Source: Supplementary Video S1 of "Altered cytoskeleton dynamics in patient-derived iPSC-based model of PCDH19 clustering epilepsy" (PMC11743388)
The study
The authors differentiate human iPSCs into cortical neurons and ask whether a pathogenic variant of the adhesion protein PCDH19 (p.Pro451Leu, iPSCs from a mosaic male patient) affects actin filaments and microtubules. Controls are iPSCs from a healthy male donor.

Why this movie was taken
It is part of the live imaging of microtubule growth at the distal ends of neurites. Neurons at day 20 of differentiation were transfected with GFP-EB3 and imaged 24 h later. EB3 binds the plus ends of growing microtubules, so each moving green "comet" marks one growing end. Left panel: control; right panel: PCDH19mut. Confocal, one 2 µm optical section, 0.526 s per frame, for 2 min; clock at top right of each panel (h:min:s). The paper deconvolved the images before tracking. Scale bar 5 µm. Which side of each panel faces the cell body is not stated.

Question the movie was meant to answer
How do EB3 comets move (number, speed and direction) in control and PCDH19mut neurites, and do the two differ?

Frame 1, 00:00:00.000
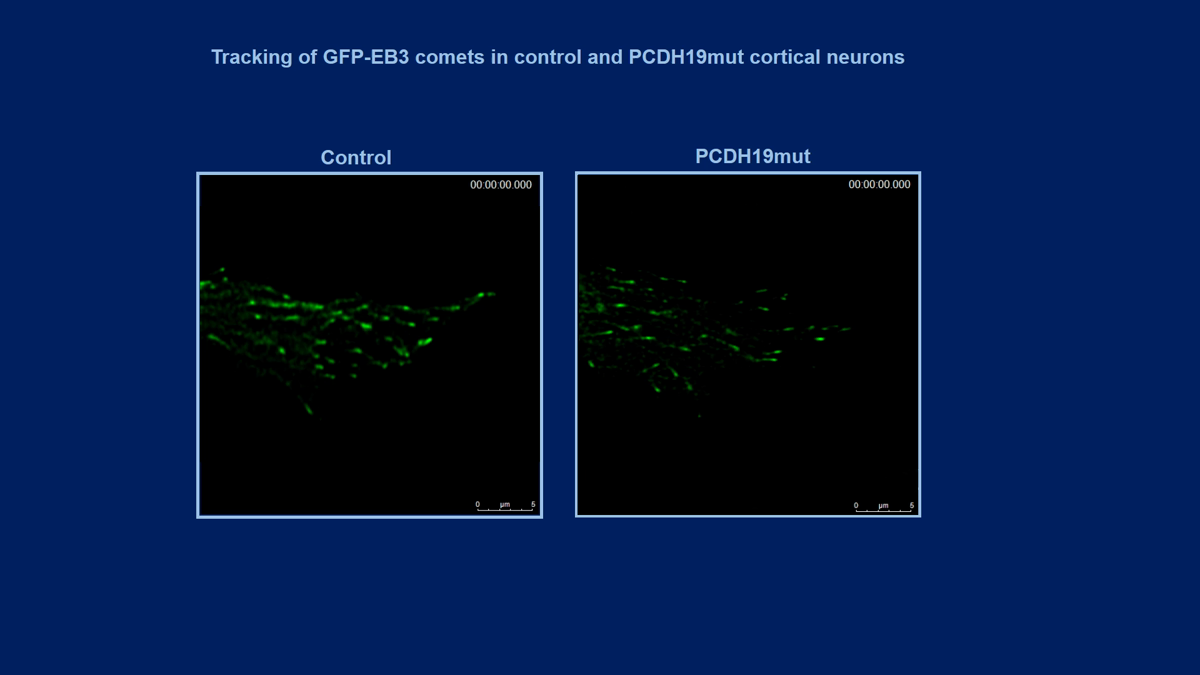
Growing microtubules are caught here near the ends of two neurites, from a control and a PCDH19mut human cortical neuron. Each polymer adds GTP-tubulin at its plus end, and EB3 binds the short stretch behind that end where the nucleotide has not fully matured. A GFP-EB3 comet therefore marks a growing end; in other cells it vanishes when growth stops or the microtubule begins to shorten. Such growth supplies the tracks for transport and lets microtubules probe the actin-rich margin. The experiment asks whether the PCDH19 variant, in an adhesion protein, alters this inner scaffold, through how many ends grow, how fast and which way.

Both neurites already contain dozens of growing ends, mostly elongated along the process. In the control, several line up in rows, as expected if microtubules run in bundles. Microtubules fan out across a region about 10 µm wide, probably a growth cone, and a few ends enter narrow extensions beyond the main array. The mutant has a similar fan, with its comets looking finer and more separate. GFP-EB3 expression and the thin optical section could explain that difference, and one still frame cannot give speed or direction.

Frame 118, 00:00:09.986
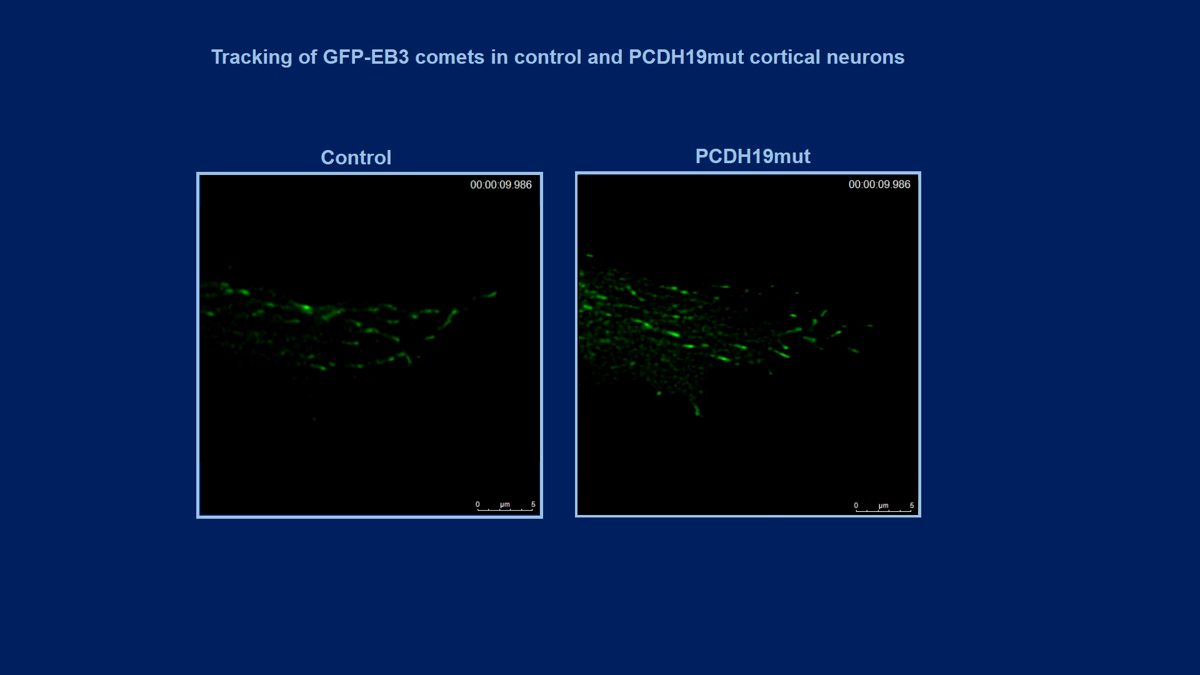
Microtubule growth is now reaching the edges of both neurites, and single ends show how it proceeds and stalls. In the mutant, one plus end grows out of the dense array into a side protrusion, covering about 2 µm at roughly 0.3 µm/s. It follows an earlier end, a faint dot near the same place that loses its EB3 by about 5 s. The newcomer stays bright there and pauses at 9-10 s, probably slowed by the membrane or actin. In the control's long narrow extension, one end slows rather than stops: it advances about 1 µm in 10 s (0.1 µm/s) and closes on a fainter end already at the tip, so the outermost position hardly changes. Another control end, in the lower side extension, creeps forward and fades almost completely, as expected if growth stopped, although loss of focus is possible. Other control comets curve along the outer margin, suggesting that the boundary guides their microtubules.

The panel-wide dimming in the control and sudden speckle in the mutant are more likely optical or processing effects than changes in growth, so brightness cannot be used to compare comet number.

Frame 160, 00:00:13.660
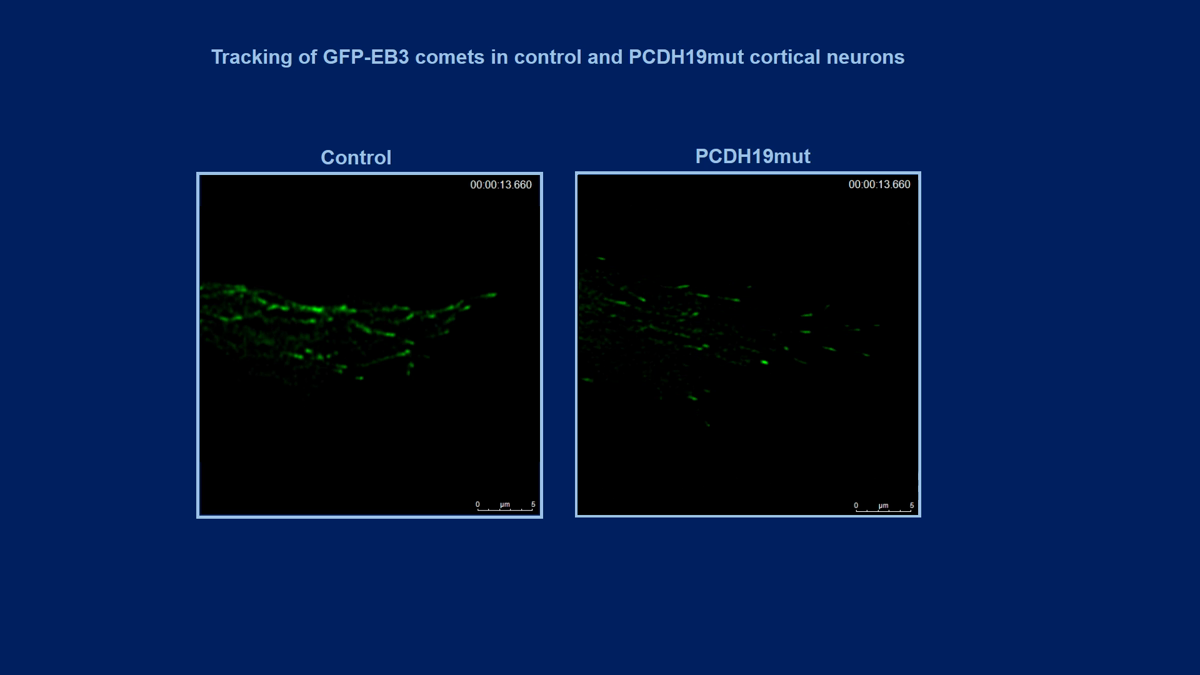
Microtubules keep growing toward the splayed edges of both neurites, and most plus ends that can be followed head that way. If the splayed end is distal, this is the plus-end-out polarity known for axons, although a few comets per panel cannot rule out reverse growth. In the mutant, an isolated end on the upper margin and another near the fan's tip each advance about 1 µm in 3.7 s, or 0.3 µm/s.

The mutant end in the side protrusion was not fully stalled, as I suggested earlier: it moves about another 1.4 µm outward while its comet shrinks to a faint dot. It stays weak even when neighbouring comets brighten around 12 s, so it is probably losing EB3 as growth falters, or leaving the section. Another end now appears at that protrusion's base.

In the control, the leading end still holds its EB3 without advancing, while another appears to follow it into the extension. Whole-panel intensity keeps fluctuating, so the sparser mutant array does not show fewer growing ends.

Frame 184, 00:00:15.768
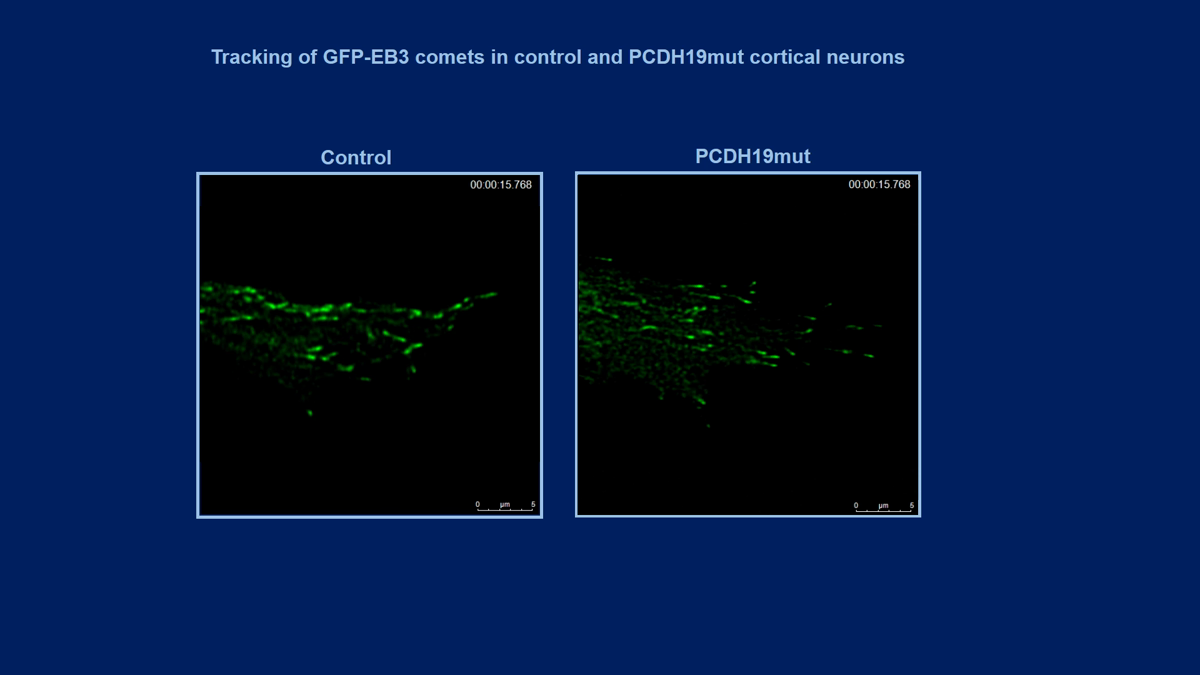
Plus ends entering the margins now split into two states: those deeper in keep growing, while those furthest out barely move. In the mutant's side protrusion, the outermost end has now stopped, remaining a faint dot, while the one behind it advances about 0.8 µm in 2.1 s (0.4 µm/s, from one comet). In the control's narrow extension, the leader still holds its EB3 almost in place and the follower closes the gap. Followers probably extend along the same paths until membrane or actin resists them. Two of the mutant's outermost comets, near the fan's tip, likewise move only slightly.

EB3 reappears in the control's lower side extension, where a comet faded earlier. It brightens within about a second and shifts slightly outward, consistent with resumed growth, a second end arriving, or a return to focus.

The mutant's speckle returns across the whole neurite within one acquisition, too abruptly and uniformly to be new microtubule growth. Advancing and stalled ends occur in both genotypes, so no difference is evident yet.

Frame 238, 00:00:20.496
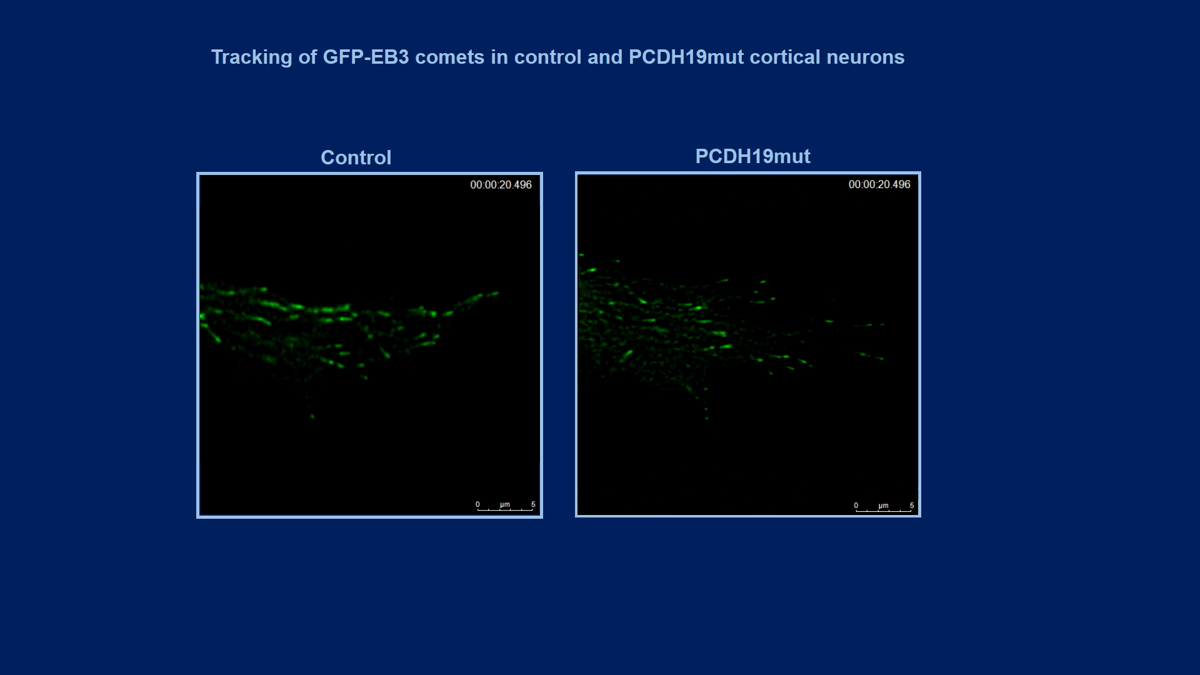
Microtubules keep extending along shared routes, and the ends in front now have different fates. In the mutant's side protrusion, the outermost end creeps another 0.4-0.5 µm and its EB3 dot then disappears at about 20 s, while the end behind it advances about 1.5 µm in 4.7 s (0.3 µm/s) without quite reaching the same point. The leader probably stopped growing or switched to shrinkage, although it could have left the section. In the control's narrow extension, EB3 forms an almost continuous row behind a leader that still barely advances, so several ends probably share this narrow space. The control's lower side extension keeps a fading dot that creeps only slightly outward, favouring a paused or failing end over sustained regrowth.

The slowing at the mutant fan's tip was brief: several comets there advance 1.1–1.4 µm, or 0.25–0.3 µm/s. A control comet in the fan apparently covers about 1.6 µm, a similar pace. These few tracks show mainly outward growth in both neurites and no clear difference.

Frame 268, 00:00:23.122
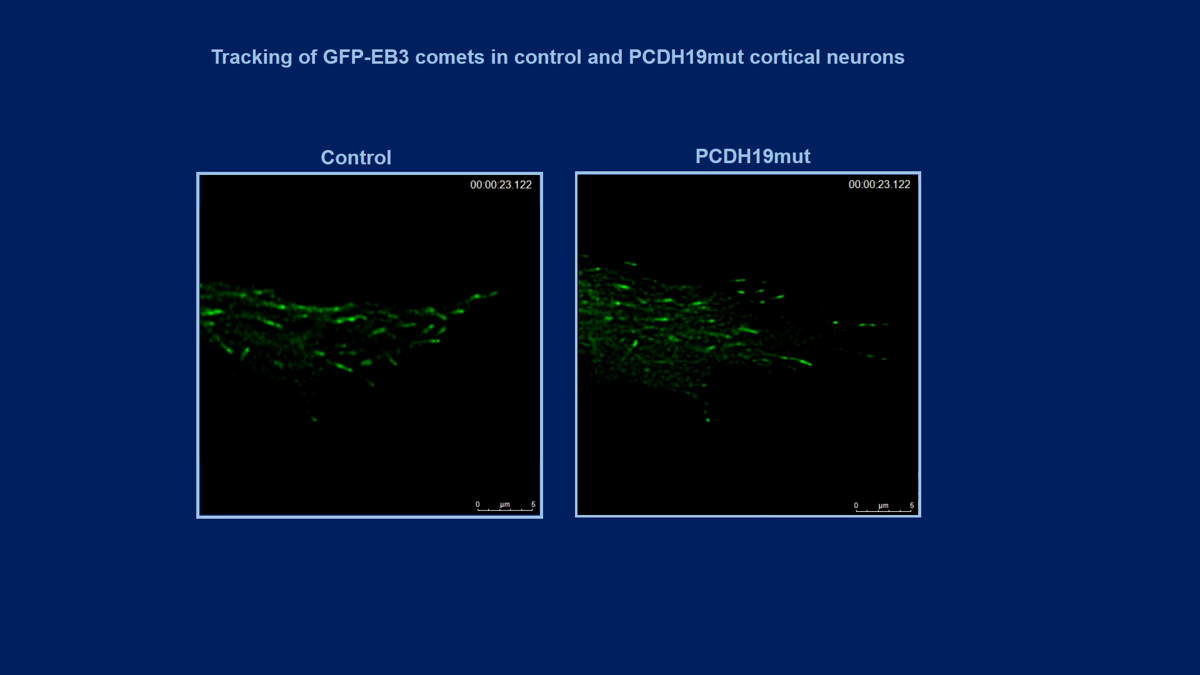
Most microtubules keep growing toward the splayed ends, but those in the narrowest spaces remain slow. In the mutant's side protrusion, the second end now behaves like the first: its EB3 dot persists but creeps only about 0.25 µm in 2.6 s (0.1 µm/s), after advancing at about 0.3 µm/s. Two successive slowdowns within about 1 µm of each other suggest a local barrier, probably membrane or dense actin. In the control's narrow extension, the leader remains stationary, while the EB3 row behind it separates into distinct comets, supporting several ends sharing that space.

Not every microtubule follows the bundles. A mutant comet crosses the dense array obliquely, covering about 1 µm (0.4 µm/s), and a control comet in the fan angles toward the lower margin at a similar pace. At the mutant fan's tip, two comets advance about 0.6 µm, while those furthest out move about half as far, so slowing there is graded. These few tracks still reveal no genotype difference.

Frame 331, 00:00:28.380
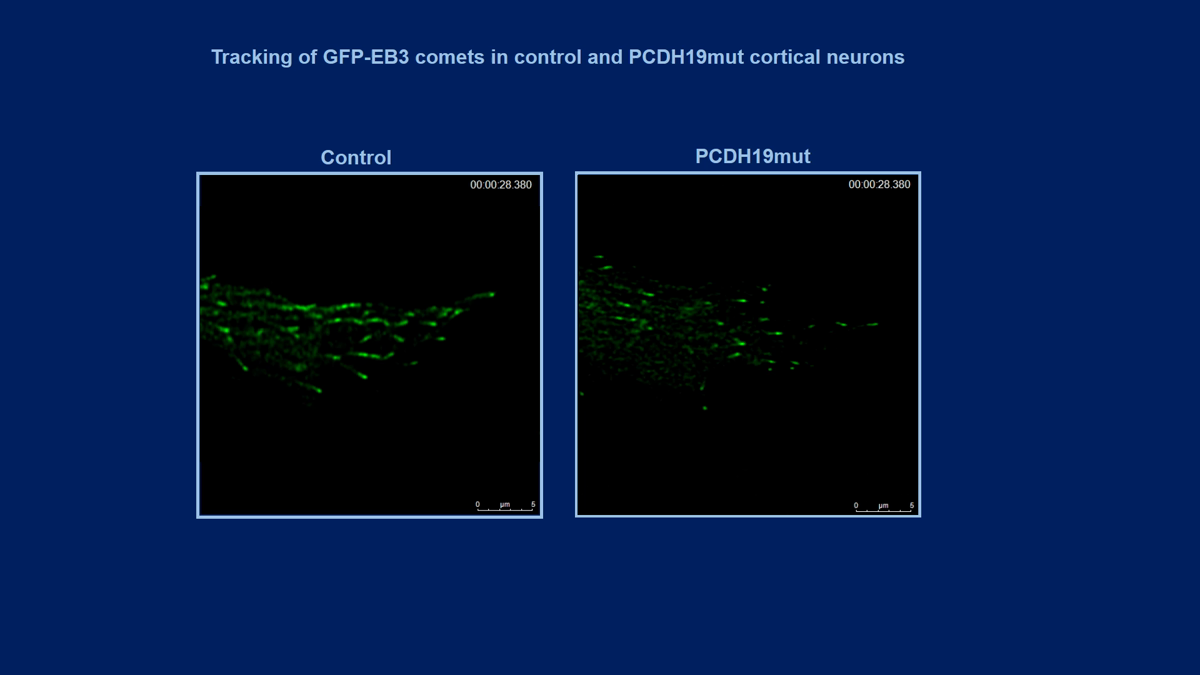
The margin now appears to push back on a microtubule that entered it. In the mutant's side protrusion, the stalled end does not simply lose its EB3. It moves about 1 µm back toward the neurite in 5 s, mostly after 25.7 s (about 0.2 µm/s), while remaining a compact dot. EB3 normally leaves a shrinking end, so depolymerization fits poorly. Actin flows rearward at only about 0.05 µm/s in growth cones of other human iPSC-derived neurons [PMC9917429], so flow alone would probably be too slow, and retraction of the protrusion is more likely. The barrier I proposed is therefore probably not fixed. Another EB3-bearing end brightens at the base by about 25.7 s and then barely advances.

In the control's lower side extension, the failing end has disappeared, while a new comet reaches the margin near its base. The leader in the narrow extension has hardly moved for several seconds, and EB3 behind it now almost joins it, as if a follower has caught up.

At the mutant fan's tip, the farthest end on each of two narrow paths loses its EB3 at about 25–26 s. Ends just behind stay bright, so growth probably failed there, beyond any dimming of the panel. No genotype difference is established.

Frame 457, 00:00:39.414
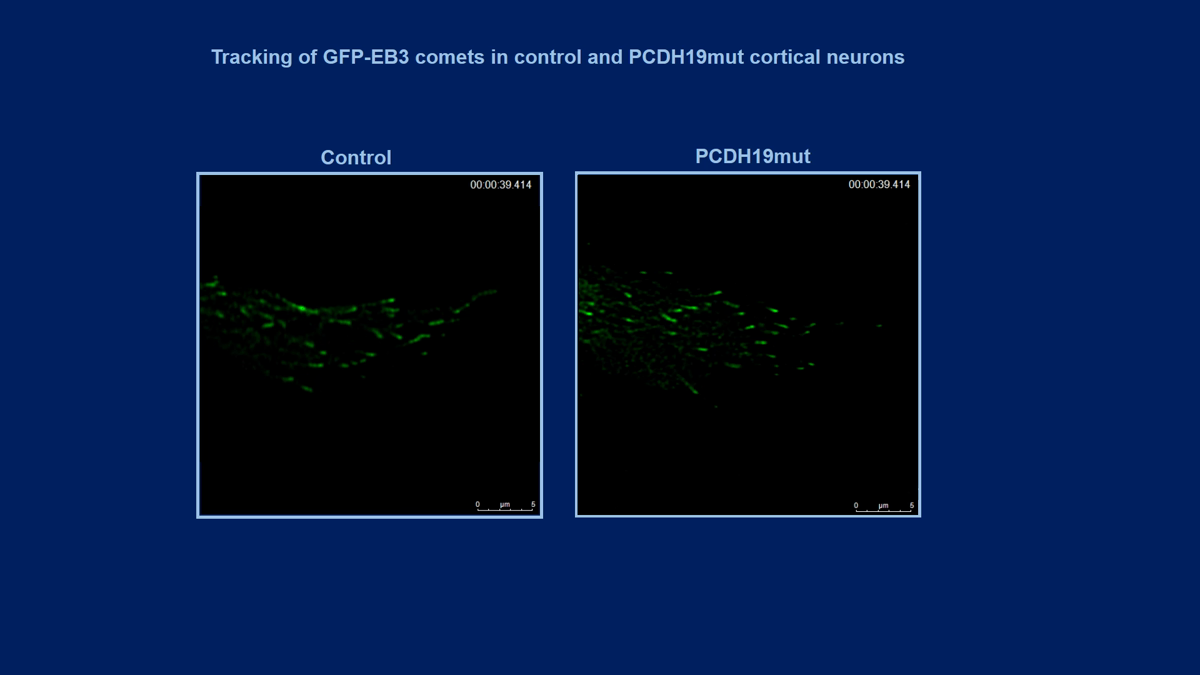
The outermost microtubules in both neurites seem to be turning over: ends in front stop and lose EB3 while others grow up behind them. At the mutant's tip, the leading comet fades soon after 28 s, and the one about 3 µm behind apparently reaches the same place by 39 s (roughly 0.3 µm/s if it is one end).

In the control's narrow extension, the leader stays bright until about 37 s, then weakens almost in place, more than the dimming panel explains. It still carries some EB3 at 39 s, so growth is probably faltering rather than over. Another control end, at the lower margin, creeps about 0.6 µm and is almost gone by 36 s.

The mutant's side-protrusion dot keeps moving back until about 31.5 s, about 1.4 µm in 8 s altogether. It then shifts about 0.6 µm sideways and slightly outward and weakens, so the pullback was limited; the sideways shift suggests that the protrusion itself moved. A long comet now grows toward that protrusion at roughly 0.4 µm/s. Both genotypes show this succession, with no clear difference.

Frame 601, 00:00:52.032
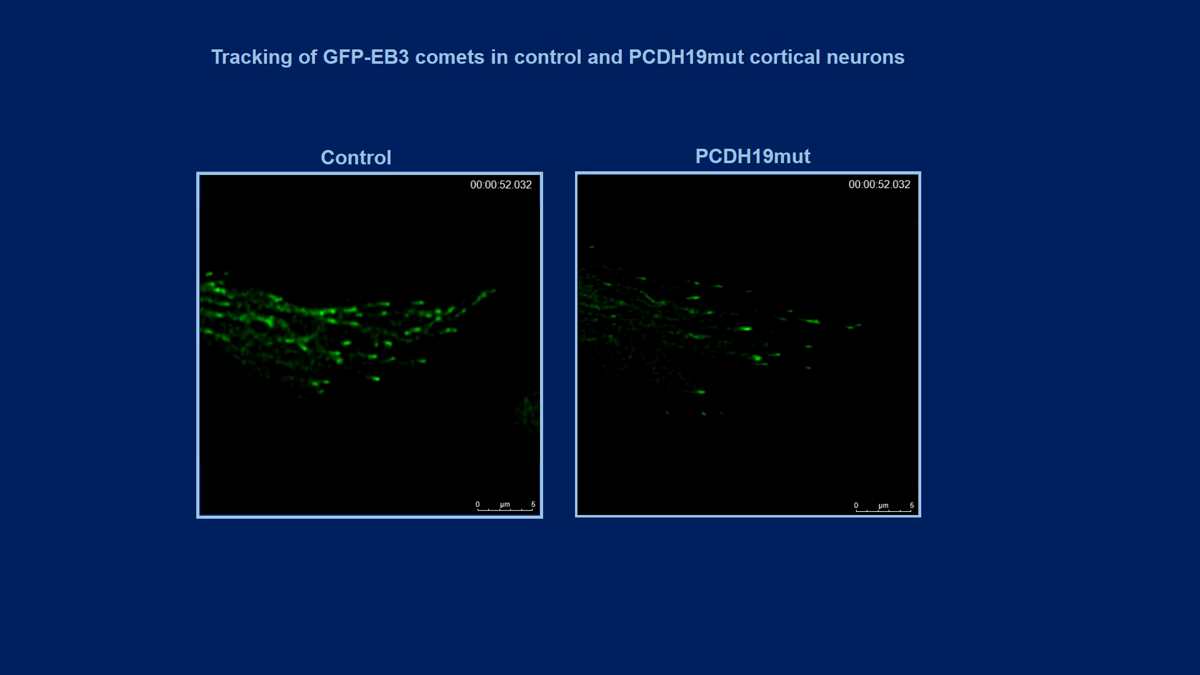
Microtubules continue to grow along routes where earlier ends stalled, and each slows in turn. In the control's narrow extension, a bright follower advances roughly 0.3 µm/s from about 43 s and by 52 s comes within about 1 µm of the old leader's position, where weak EB3 still lingers. The leader therefore weakened gradually rather than failing at once. Two ends slowing so close together suggest that the extension's end, rather than one defective polymer, limits growth.

The mutant's outermost comet grows about 1 µm past where its predecessor faded at about 30 s and is lost only at 44–45 s, close to the farthest point reached 20 s earlier. Its apparent successor slows from about 0.3 to 0.15 µm/s and is still about 2 µm short of that position. The comet aimed at the side protrusion enters, then slows to near 0.1 µm/s, while another end appears behind it.

A few microtubules point the other way. In the mutant's shaft, a bright comet runs back from the splayed end for about 4.4 µm between 44 and 52 s (0.5 µm/s), its tail trailing toward that end, as expected of a plus end growing in reverse.

The control brightens as the mutant dims, but whole-panel flicker precludes reading this as a difference in growing ends.

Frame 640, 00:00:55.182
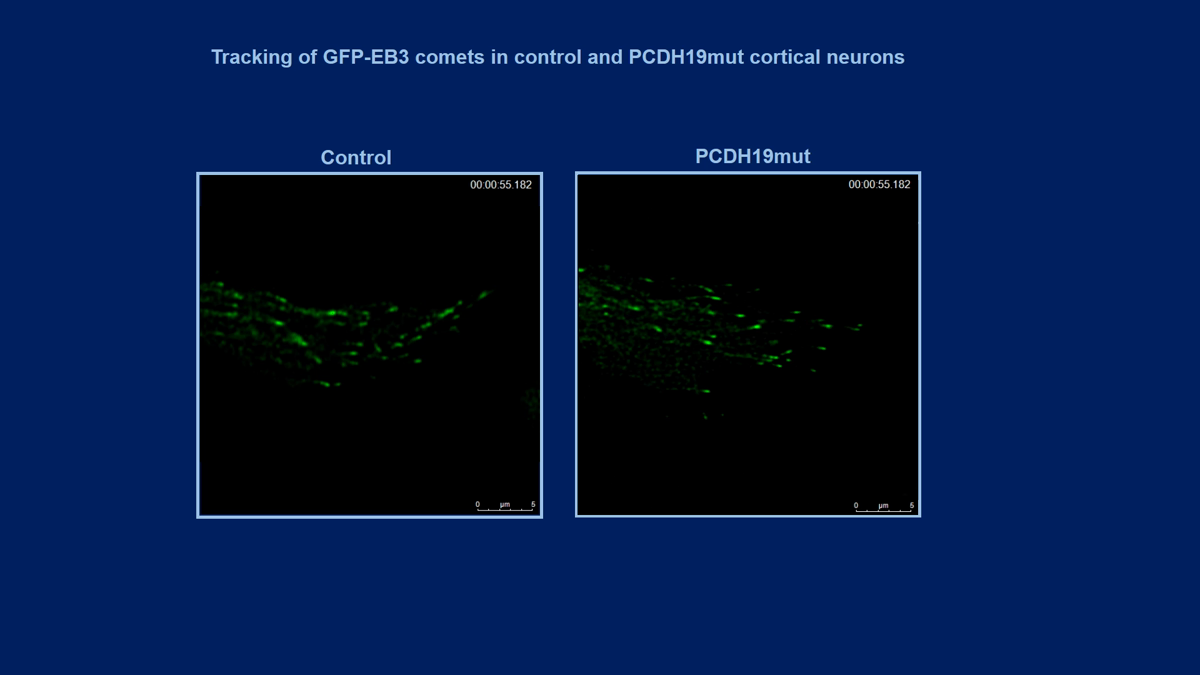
Local resistance, rather than a general shortage of tubulin, probably limits the stalled microtubules, because neighbouring ends keep growing at the usual pace. In the mutant fan, several comets advance about 0.9-1.3 µm in 3.2 s (0.3-0.4 µm/s), while the outermost one barely moves. The comet in the mutant's side protrusion also continues at only about 0.1 µm/s.

In the control's narrow extension, the follower has now stalled about 0.8 µm short of its predecessor, whose last weak EB3 is disappearing. The follower keeps some EB3 but makes no clear advance, while other comets crowd the extension's base. That supports a shared limit near the tip, perhaps drawing back slightly, although the barrier itself is not visible.

At the control's lower margin, one bright comet fades within about 2 s and stays nearly absent when the panel brightens, so its growth probably stopped. A nearby comet extends about 0.9 µm at roughly 0.3 µm/s. Growth and stalling still coexist in both genotypes, and the mutant's abrupt brightening at the end is whole-panel flicker rather than new growth.

